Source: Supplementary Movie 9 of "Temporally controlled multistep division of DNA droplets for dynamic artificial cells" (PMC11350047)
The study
The authors make cell-free droplets from Y-shaped DNA nanostructures held together by DNA linkers. Single-stranded DNA "triggers" are designed to cut the linkers. Inhibitor RNAs (microRNA sequences) block the triggers until the enzyme RNase H degrades the RNA.

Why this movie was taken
It is one of five RNA conditions testing the droplets as a comparator of microRNA concentrations. Droplets contain three nanostructures: A (green, 6-FAM), B (blue, Alexa 405) and C (red, apparently Cy3; colour assignment of C inferred). One linker type joins A to B, another A to C. A mixture of both trigger sets, inhibitor RNAs and RNase H (0.25 U/µL) was added; RNA relative to trigger was 0.75 for the A-B set and 1.25 for the A-C set. Single merged field, spinning-disk confocal, 63 °C. 96 frames, about 1 min apart; printed clock (h:min:s) from 00:06:00 to 01:37:04, zero presumably trigger addition. Scale bar 20 µm.

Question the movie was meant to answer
How does the arrangement of the three colours in the droplets change over time, if at all, and does the timing differ between B and C?

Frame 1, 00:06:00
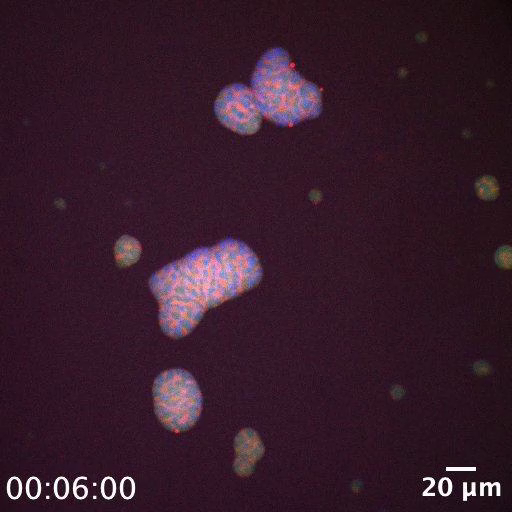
These droplets are cell-free condensates of Y-shaped DNA nanostructures, fluid because sticky-end base pairing continually breaks and re-forms at 63 °C. A, B and C presumably each pair mainly with their own kind, so the A-B and A-C linkers act as surfactant-like bridges that keep three otherwise immiscible DNA liquids in one body. A carries both linkers; B and C share none. Trigger strands cut the bridges, inhibitor RNAs hold the triggers back, and RNase H frees them by degrading the RNA in RNA-DNA hybrids. With RNA at 0.75 of trigger for A-B, about a quarter of those triggers should be free from the start; at 1.25, the A-C triggers should stay blocked until the excess RNA is also consumed. The design therefore predicts that B parts from A first, and the delay reports which RNA was more abundant.

At 6 minutes A spreads almost evenly through every droplet, as expected for the partner bridged to both others. B and C share that A unevenly: C-rich strands interleave with B-rich pockets on a scale of a few micrometres, probably because nothing links B to C directly. Whether this mottling predates the triggers or reflects early cutting cannot be told from one frame. The lobed large droplets look like incompletely relaxed fusions. A few C-rich specks sit on droplet surfaces, perhaps C that was never incorporated.

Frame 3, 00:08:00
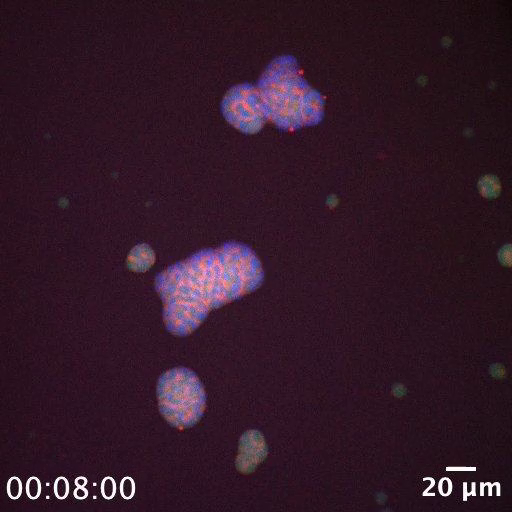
A still fills every droplet evenly and keeps B and C bridged through it, so neither set of linkers has visibly failed. On the three-lobed droplet and the large elongated one, the B-rich rim looks more continuous than at 6 minutes and C more confined to interior strands. Early loss of A-B linkers could send B outward, and about a quarter of the A-B triggers should be uninhibited. But A has not withdrawn from the B-rich regions, and C and A dim slightly more than B in these two minutes, so a small focal shift through the droplets is as likely a cause.

C-rich strands keep their layout, including the loop around a B-rich core in the smaller droplet touching the three-lobed one, so domains rearrange over minutes or longer. Droplet outlines also relax little, consistent with a viscous, still cross-linked liquid. No B or C body has detached, so neither comparator output has been delivered.

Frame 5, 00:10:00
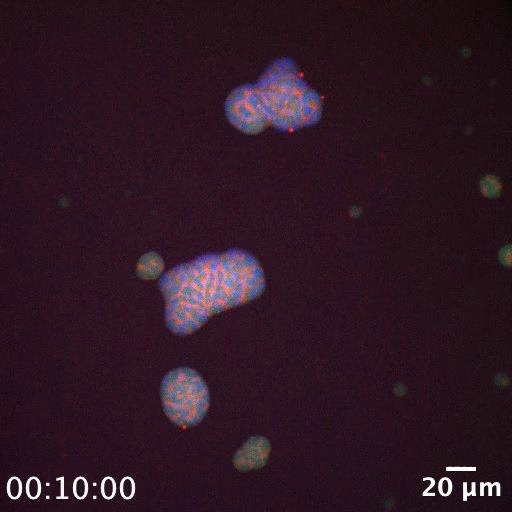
A still bridges B and C in every droplet, while the B-rich and C-rich domains coarsen slowly within the shared A. In the large elongated droplet, C strands now stand out more sharply around B-rich pockets, and in the oval droplet C is gathering into chunkier patches. Fewer intact linkers would make A a poorer mediator between B and C and favour larger domains. Ordinary ripening of an already demixed liquid could do the same, so this does not yet prove cutting.

B has not built up at the surface: the rim in the oval droplet is weaker than at 8 minutes. B also looks dimmer overall, but the background fades with it, so bleaching or focus is as likely as B loss.

The smaller droplet and its three-lobed neighbour share a broader contact, perhaps early fusion, while its C loop persists, which suggests slow internal mixing. Neither B nor C has separated.

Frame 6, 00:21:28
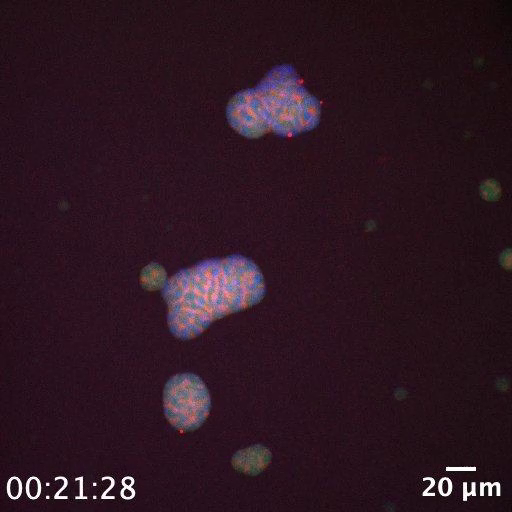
The droplets are still in the lag before any release: the linkers keep B and C joined through an evenly spread A. In the large elongated droplet, the C-rich strands and B-rich pockets keep their layout almost unchanged. The smaller droplet beside the three-lobed body is merging with it, and its C loop is bent but still recognisable, so internal mixing is slow but not frozen.

If about a quarter of the A-B triggers were free from the start, their cutting has not been enough to expel B or to clear A from it. Probably separation needs the bridges to fall below a threshold, and RNase H has not yet freed enough triggers.

The notched small droplet is relaxing toward an ellipse, whereas the large lobed bodies keep their shape, as expected if relaxation time scales with size; fusion times of similar Y-motif droplets also grow with size (PMC10044877). B and C show no difference in timing yet.

The printed clock jumps eleven minutes in one frame, but the droplets change no more than in an ordinary one-minute step. Probably only a minute or two passed.

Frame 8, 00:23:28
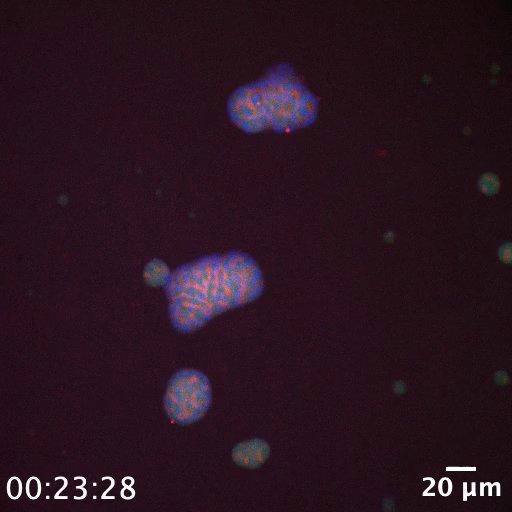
Fusion is the clearest process now: the three-lobed body and its smaller neighbour have filled much of the cleft between them, as still-fluid DNA should. The satellite beside the elongated droplet touches it without merging.

B outlines several droplets more continuously, and the top lobe of the three-lobed body looks B-rich with little visible C. Cutting of A-B linkers could send B outward. But A and C dim together while B dims less, and surface C specks fade in the same step, so a focal drift that shows the channels differently could explain much of it. A has not thinned out in the B-rich regions, which argues against real A-B separation.

C remains inside as strands in the same evenly distributed A; in the elongated droplet they look longer and more parallel. Both bridges therefore appear to hold, and no B or C body has detached. By image change only about two ordinary one-minute steps have passed.

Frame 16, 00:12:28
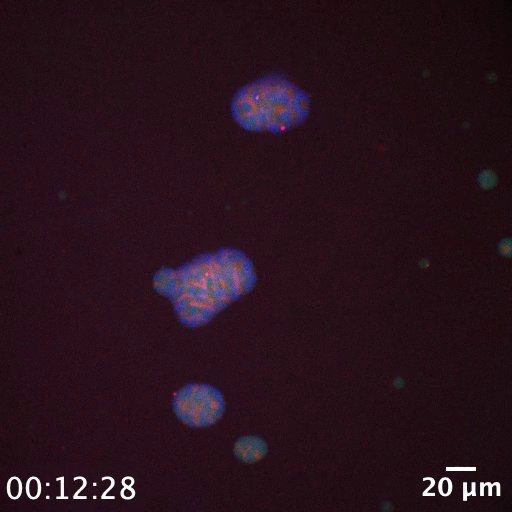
The droplets are still bridged, with A even throughout, while fusion and surface tension reshape them. The three-lobed body has absorbed most of its top lobe and become nearly elliptical. The satellite has moved from touching the elongated droplet to joining it through a widening neck. The oval droplet has rotated, carrying its attached C speck with it.

This relaxation is progressive and effectively irreversible, yet the printed clock jumps from 29:28 back to 11:28. Probably two blocks of stamps were swapped by ten minutes, making this about 21 to 22 minutes.

The B-rich rim has persisted for several minutes, but A and C have faded steadily over the same frames, so it may be partly a slow loss of focus rather than B sorting outward. C strands and rings coarsen slowly inside and B and C avoid each other more clearly, while neither excludes A. The profiles have also shrunk, which suggests DNA loss, though defocus could contribute. Neither B nor C has detached.

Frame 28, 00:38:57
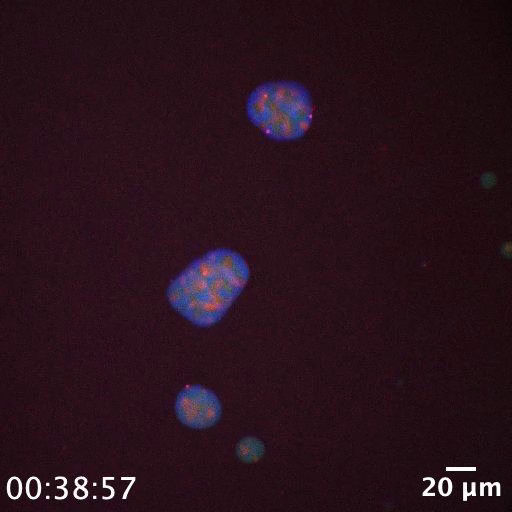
B and C are demixing further from each other inside a shared A, while the bodies round up. In the elongated droplet and the former three-lobed body, thin C strands and rings have given way to fewer, chunkier C-rich patches in a more continuous B-rich background. A remains nearly even across both: places that look rich in A are mostly places where B and C are both weak. So neither A-B nor A-C contact has visibly failed. Partial cutting may be weakening A's power to reconcile B with C, though ordinary ripening remains possible.

The elongated droplet drew in its satellite within minutes, showing that whole bodies still flow and fuse. Meanwhile the smallest droplets shrank or faded, perhaps because lost linkers or small size favour dissolution, although a focal change could contribute.

The printed clock leaps from about 20 to 36 minutes with little structural change. The droplets brighten at the leap, probably through refocusing, so only a minute or two probably passed there, and this interval spans about twelve frames.

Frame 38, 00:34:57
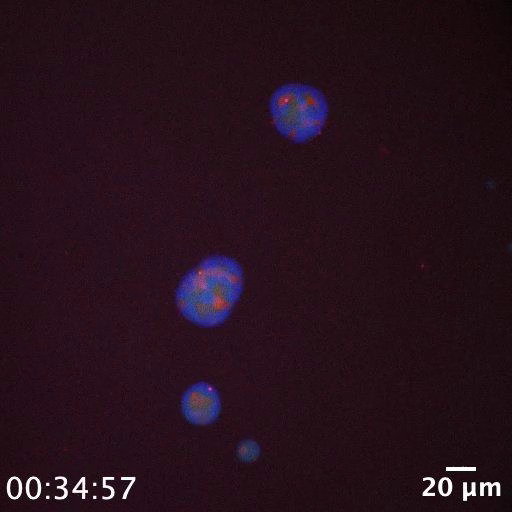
B and C keep separating within a common A, moving from interleaved domains toward an A-and-B phase outside and an A-and-C phase inside. In the upper, former three-lobed droplet, B now forms a near-continuous matrix around a few compact C patches. The round droplet below the elongated one shows the trend best, with B weakest and C strongest in its core. A is strong in that core and only slightly weaker in the surrounding B, so this is B parting from C, not clearly B parting from A. In the elongated droplet, C fragments have consolidated into an arc bounding a B-rich cap, and a shallow notch marks where the arc meets the surface, perhaps left from an old fusion. Nothing has detached.

Every droplet has a smaller profile, the elongated one by about a sixth, and the smallest near the field edge have almost vanished. Probably DNA is dissolving, small bodies first, though the fading of A and C over these frames also points to focal drift.

Rounding and coarsening continue smoothly while the clock jumps back from about 44 to 31 minutes, supporting another stamp swap; about ten minutes really passed.

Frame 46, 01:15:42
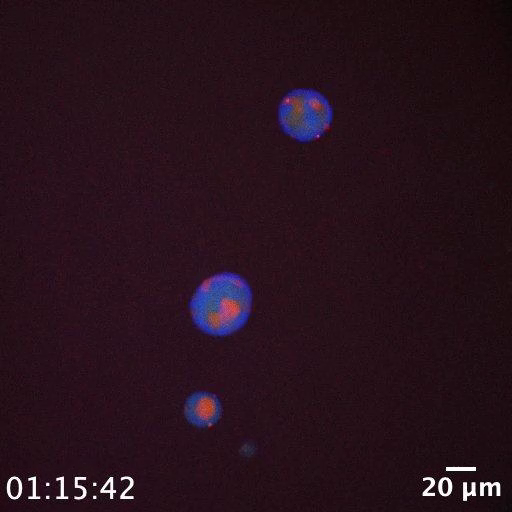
Each droplet is resolving into two blends that both keep A: a B-rich one outside and a C-rich one inside. A runs evenly through shell and core, so A-B and A-C bridges are probably both still plentiful, and what has failed is the compatibility of B with C. The small round droplet shows it best: its C has condensed into a compact, rounder core within a B-rich shell. The core's brightening was abrupt, as the whole field sharpened in one step, and is probably focus, but its rounding was gradual. In the elongated droplet, C fragments have merged into one large bent patch, while C remnants stay near the surface, so sorting is slower there.

That droplet has become nearly round and its notch has closed, so surface tension was finishing an old fusion. Neither B nor C has detached. The faintest small droplet keeps shrinking and fading, consistent with dissolution or defocus.

The clock advances 41 minutes, but the modest, smooth changes suggest about nine, so timing from the stamps remains unsafe.

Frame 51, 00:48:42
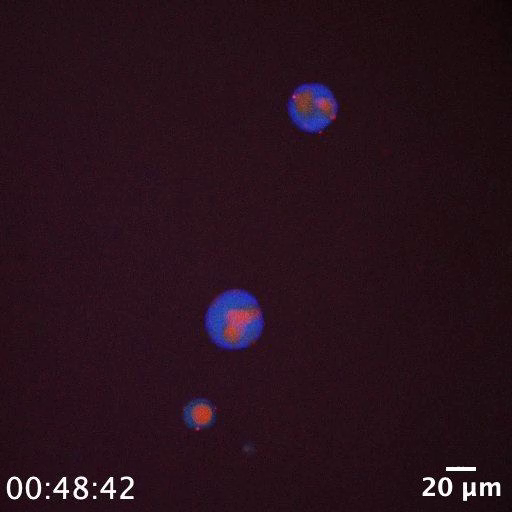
B and C are now almost fully parted, yet A still pervades both. In the largest droplet, C lies in one bent inclusion that reaches toward the surface, set in a more uniformly B-rich body; A is about as strong in that body as in the inclusion. In the upper droplet, B is cleared from two C-bearing domains, one of them more compact. Because A has left neither partner, this stage shows the B-C mismatch and does not yet show which linker is being lost faster.

The small droplet keeps a compact core of C and A while its B-rich shell thins: its profile shrinks by about a quarter as the core holds its size. Freed DNA may be dissolving from the shell, or the droplet may be tilting or moving out of focus.

The largest droplet's surface C patches faded only in the last minute or so, as it shifted and probably rotated, so they may have left the focal plane rather than merged with the inclusion. Neither B nor C has detached, so the comparator still has no output. The faintest droplet has nearly vanished.

The clock falls 27 minutes while the droplets change smoothly, again pointing to misplaced stamps; roughly five minutes really passed.

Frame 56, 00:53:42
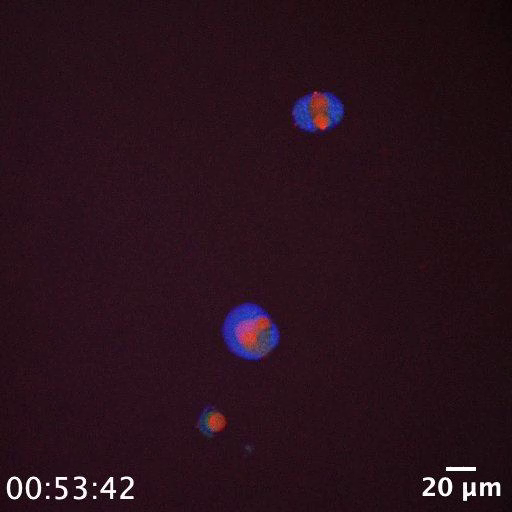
The B-rich phase no longer fully engulfs the C-rich one: the droplets are starting to turn inside out. Probably cutting leaves too little bridged A on either side to keep the tension between the two blends low. In the smallest coloured droplet, the C core slid off-centre over about three minutes and now protrudes from one side, with B reduced to a crescent behind it. Until a minute ago A was even across this droplet; now it gathers in a layer between B and C. This is the first clear withdrawal of A into a liquid of its own.

The upper droplet has rotated and elongated, and its C-rich domains now form a band reaching both surfaces between two B-rich lobes, with A still even across band and lobes. In the largest, a fainter extension of the C-rich inclusion reaches the surface where the outline flattens. Rotation could expose existing asymmetry, but the changed outlines argue for real dewetting.

In the smallest droplet A is drawing away from B, and its C core has barely begun to lose A, so no clear lead can be read yet. Nothing has detached.

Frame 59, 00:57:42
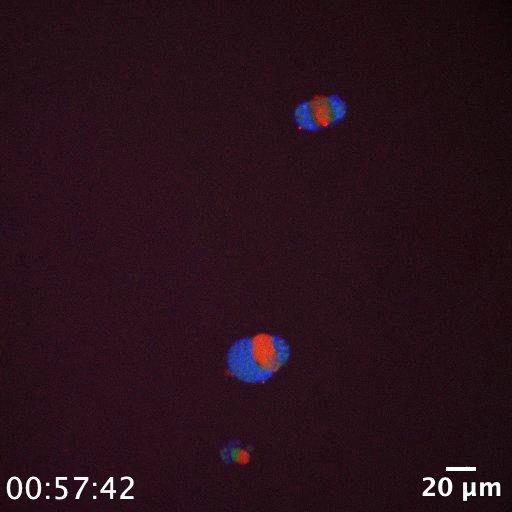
The C-rich phase is emerging from the B-rich phase in all three coloured droplets, while only the smallest shows A demixing strongly. In the largest, the C-rich inclusion moved from inside to the surface over about three minutes and now bulges between a large B-rich lobe and a small one, with clefts where they meet. Rotation probably helped expose this, but the new clefts mean real reshaping. A is equally strong in its C inclusion and its B lobes, so both bridges still blend A there. The upper droplet's B lobes have rounded further against their central band, deepening its grooves, and a thin A-rich edge begins to line the band.

The smallest droplet now reads B, then A, then C. This order mirrors the linkers, since A is bridged to both partners and B and C share none. A fell by about a third in its C core over the same three minutes in which it broke up within B, so A is leaving both partners nearly together there. Its B has become faint and lumpy, perhaps fragmenting or dissolving, as the faint neighbour drifts into contact.

Neither B nor C has a clear lead, and no lobe has clearly detached.

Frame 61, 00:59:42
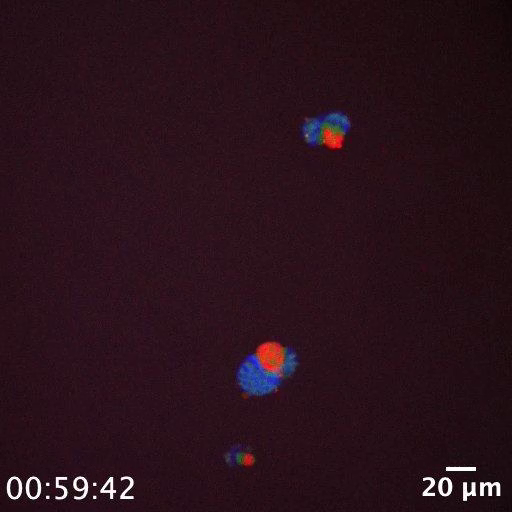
A is starting to part from B and from C at the same time, as expected if A-B and A-C bridges reach a critical loss together. In the largest droplet, A streaks appear in the B body in the same two minutes in which A begins to thin in the C ball, which has rounded into a near-sphere bulging from the surface. Until now A was smooth throughout this body, so the streaks are new: a uniform A-B blend breaking up, as a mixed liquid does when it becomes unstable.

In the upper droplet, the C-containing band gave way within one minute to a compact C body on one side, capped by A, which separates it from two B lobes. The droplet also moved and turned, so part of this is a new view. Its lobes turn mottled with A in the same step.

A still links C to B as a layer between them, so some of both kinds of bridge probably remain. The smallest droplet went through this stage about four minutes earlier, perhaps because strands and enzyme reach the inside of a small body sooner. Neither B nor C has detached.

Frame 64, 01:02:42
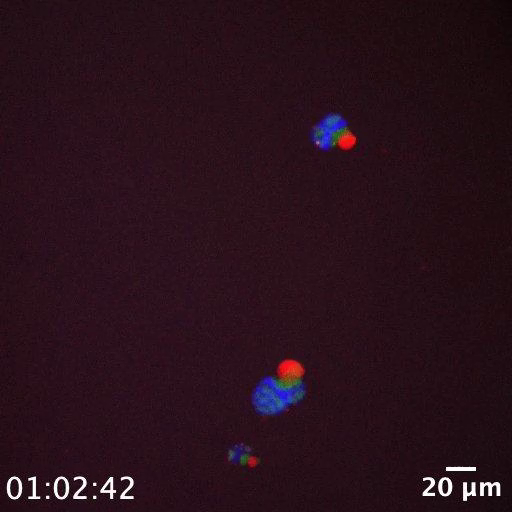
A is draining from C and from B together, so both sets of bridges appear to be failing at nearly the same time. In the largest droplet, A inside the C ball falls by about 40% in three minutes, while the A in the B body sharpens into streaks separated by purer B. The upper droplet does the same, its C losing more than half of its A.

The A expelled from C collects as a cap beneath it, so C touches the rest of the droplet only through A. In the largest droplet, the C ball climbed steadily out of the cleft and now sits on that cap; in the upper one, C has rounded into a smooth sphere on a narrow A-rich base. Rotation may have turned these contacts side-on, but C protrudes more in all three droplets. As C withdrew, the B lobes in each larger droplet drew together behind it.

C's narrow contact reflects its small, rounded body and is not evidence that its bridges failed first. The RNA ratios predicted that B would clearly lead, and no such lead is visible. The smallest droplet keeps its B-A-C order, with its B lumpy. Nothing has detached.

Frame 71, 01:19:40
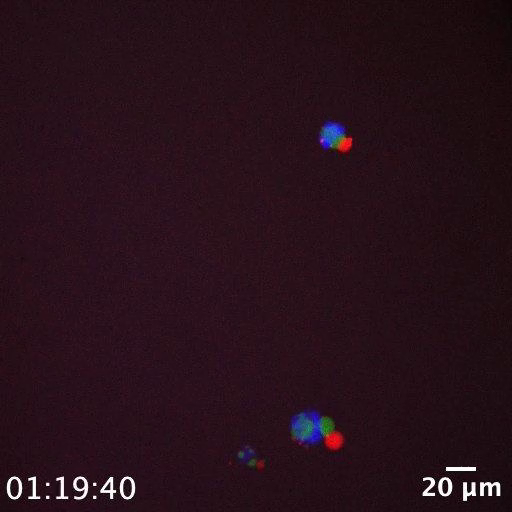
C becomes free of A within about two minutes, and the droplets then resolve more slowly into B, A and C. In the largest droplet, C lost its remaining A and became a clean sphere touching A over a narrow area. The B body then rounded from two lobes into one. Late in the interval the A cap beaded up. C also swung off the A-B axis, so its attachment may be loose, although whole-droplet rotation contributes.

A streaks inside B have merged into broader domains, so this A is demixed but still enclosed. It began to separate when the A in C did; it finishes later because many scattered pockets must find each other and coalesce, which does not require that more A-B bridges survive. The upper droplet keeps the same order in a tighter cluster, while the smallest is fading, perhaps by dissolution or defocus.

A tiny C speck on the B side of the smallest droplet comes to lie a few micrometres off its surface early in this interval. It may have been shed, but it is far smaller than the main C body, which stays attached.

About nine minutes pass. The ten-minute clock jump at the end comes mainly from misplaced stamps before it.

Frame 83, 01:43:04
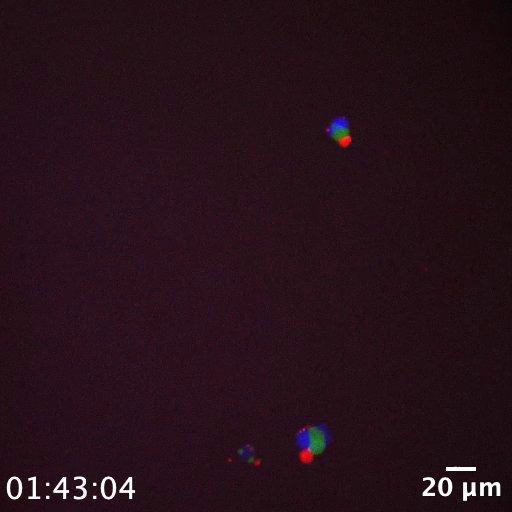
A is gathering into a single liquid phase. In the largest droplet, the A enclosed in B and the external A bead drew together, joined, and within a few frames rounded into one smooth oval body flanked by two B lobes. The A-B overlap faded as they merged, so A and B are now almost fully demixed, probably because few A-B bridges remain, though rotation out of an overlapping view contributes. A still meets B along a broad face.

C remains a sphere with a narrow contact, now at the A-B junction; with no B-C linker, residual A or projection may explain its apparent touch with B. The upper droplet has sorted into a clearer B-A-C chain, while the smallest keeps its separate A beads.

Nothing has detached from the larger droplets. The largest droplet's profile has shrunk by a further third or so, consistent with DNA dissolving as bridges are lost. The stamps run out of order again; about twelve frames, and so about twelve minutes, passed.

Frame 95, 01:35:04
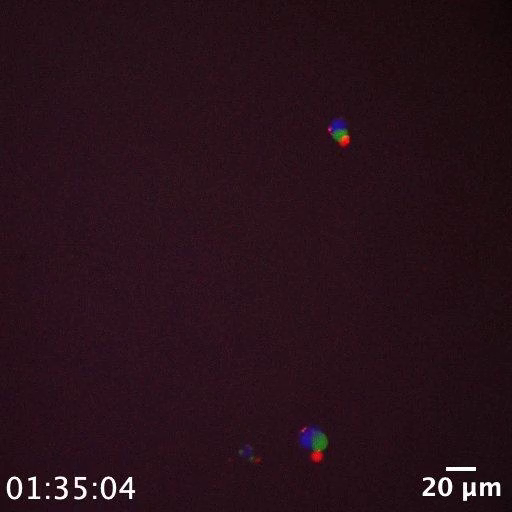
The largest droplet has settled into the order its linkers dictate, B then A then C. The C sphere slid steadily from the A-B junction to sit under A alone, as expected if only A retains bridges to C. Over the same frames the far B lobe shrank from view, leaving A as a rounded body beside one B body. Rotation could produce both shifts, but either way C's earlier contact with B was probably incidental. The upper droplet keeps the same chain, and its A-B overlap has cleared to a sharper boundary. The smallest droplet fades in place, perhaps by dissolution, bleaching or defocus.

A, B and C are now demixed, with almost no A left in the B body or the C sphere, yet neither B nor C has detached from the larger droplets; residual bridges or simple adhesion may hold them. A left C and began to leave B within about the same few minutes, then took some twenty minutes more to clear from B. Onset therefore gives no clear order, and the slow finish on the B side reflects coalescence as much as cutting. The backward clock is another misplaced stamp.

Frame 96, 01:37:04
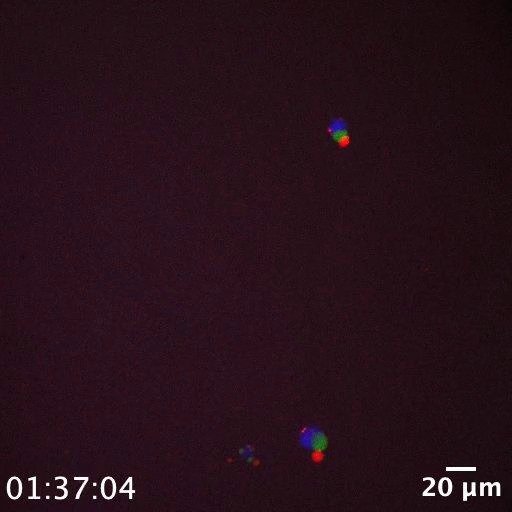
The two larger droplets have stopped rearranging: each still holds the B-A-C chain, with the same sharp A-B face and the same narrow A-C contact. With A, B and C already demixed and the spheres rounded, little tension is left to drive movement, although the bodies have kept shrinking slowly. The remaining contacts are probably held by a few uncut bridges or weak adhesion, so cutting here yields sorting rather than full release. Tiny C specks still cling to the B surfaces, though no linker joins B to C.

The smallest droplet has become clearer, showing a B body with two A beads and a rounded C bead beside one of them. This makes defocus a likely part of its earlier fading, besides shrinkage. A small separate C bead beside this cluster has been there for about thirty frames, since soon after A began to leave C in the larger droplets. It may be a surface speck that came loose rather than a released C body.

B and C parted from A at nearly the same time, so this droplet population reports no clear winner. The printed 01:37:04 is also out of order; about 99 minutes separate the first and last frames.

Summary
These cell-free droplets are DNA liquids in which A-B and A-C linkers hold three otherwise immiscible nanostructures together. Triggers cut the linkers once RNase H has removed the inhibitor RNA; the movie shows the arrangement, not the cutting itself.

At 00:06:00, A is spread evenly while C strands interleave with B pockets. Over the next 50 minutes or so the droplets fuse and round up, and B and C separate from each other within the shared A. By printed 00:48:42 each droplet holds a B-rich blend around a C-rich one, both still full of A. From 00:53:42 to 00:57:42 the C-rich part emerges at the surface. Then A leaves both partners: first in the smallest coloured droplet (00:53:42), about four minutes later in the two larger ones (00:58:42 to 00:59:42). C is clean within about six minutes of that, whereas A in B coarsens from streaks into one body over some twenty-five. At the end the larger droplets are B-A-C chains, still in contact.

The printed stamps are shuffled within blocks, but the frames run smoothly in file order. Put in order, A starts leaving at about 63 minutes in the smallest droplet and 67 in the larger ones, and the last frame is near 01:45, not 01:37.

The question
The arrangement clearly changes, from B and C interleaved in a common A, to a B-rich blend around a C-rich blend, to three demixed liquids in a B-A-C chain. The timing of B and C does not differ clearly: A begins to withdraw from B and from C within about two minutes of each other in each droplet. C then finishes sooner, but the slow finish on the B side can be coalescence of A pockets rather than later cutting. The apparent early exit of B is B separating from C, since A stays in both until late.

The companion movies show what a clear order looks like. In Movies 6 and 8, C leaves clean while A and B stay blended; in Movies 7 and 10, B leaves clean while A and C stay blended, and ten minutes or more pass before the second split. This movie lies between them, near the comparator's balance point. The stated RNA ratios (0.75 and 1.25) predict a B-first order that is not visible here, so the two trigger sets may not release at equal rates for equal RNA, or a short lead is hidden. Three droplets and no witnessed detachment of a main body limit this.

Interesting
1. A leaves the B body as fine streaks that coarsen, but leaves C by draining into a cap. A blend that becomes unstable everywhere at once would make streaks, and Movies 6 and 8 show similar mottling when A and B demix. The streaks are clear; the cause is a guess. Label the linkers, or add excess active trigger late.

2. The larger droplets lose about nine tenths of their profile area, and most small ones vanish. Linker loss may lower the stability of a DNA network near its melting point, so DNA dissolves; in other work, Y-motifs with 8-nucleotide sticky ends condense only at about 63 °C (PMC10044877). I am confident of the shrinkage in this plane, moderately of dissolution; defocus also contributes. Take z-stacks and measure DNA in solution, with a no-trigger control at 63 °C.

3. The B-A-C chains persist in contact at the end. Residual bridges or low interfacial tension could hold them. In Movies 6 and 7 free spheres of the first-released partner appear, although many later pairs stay touching. The contact is clear, its cause a guess. Compare chains after complete trigger cutting with linker-free A, B and C droplets brought together, or pull them apart with optical tweezers.

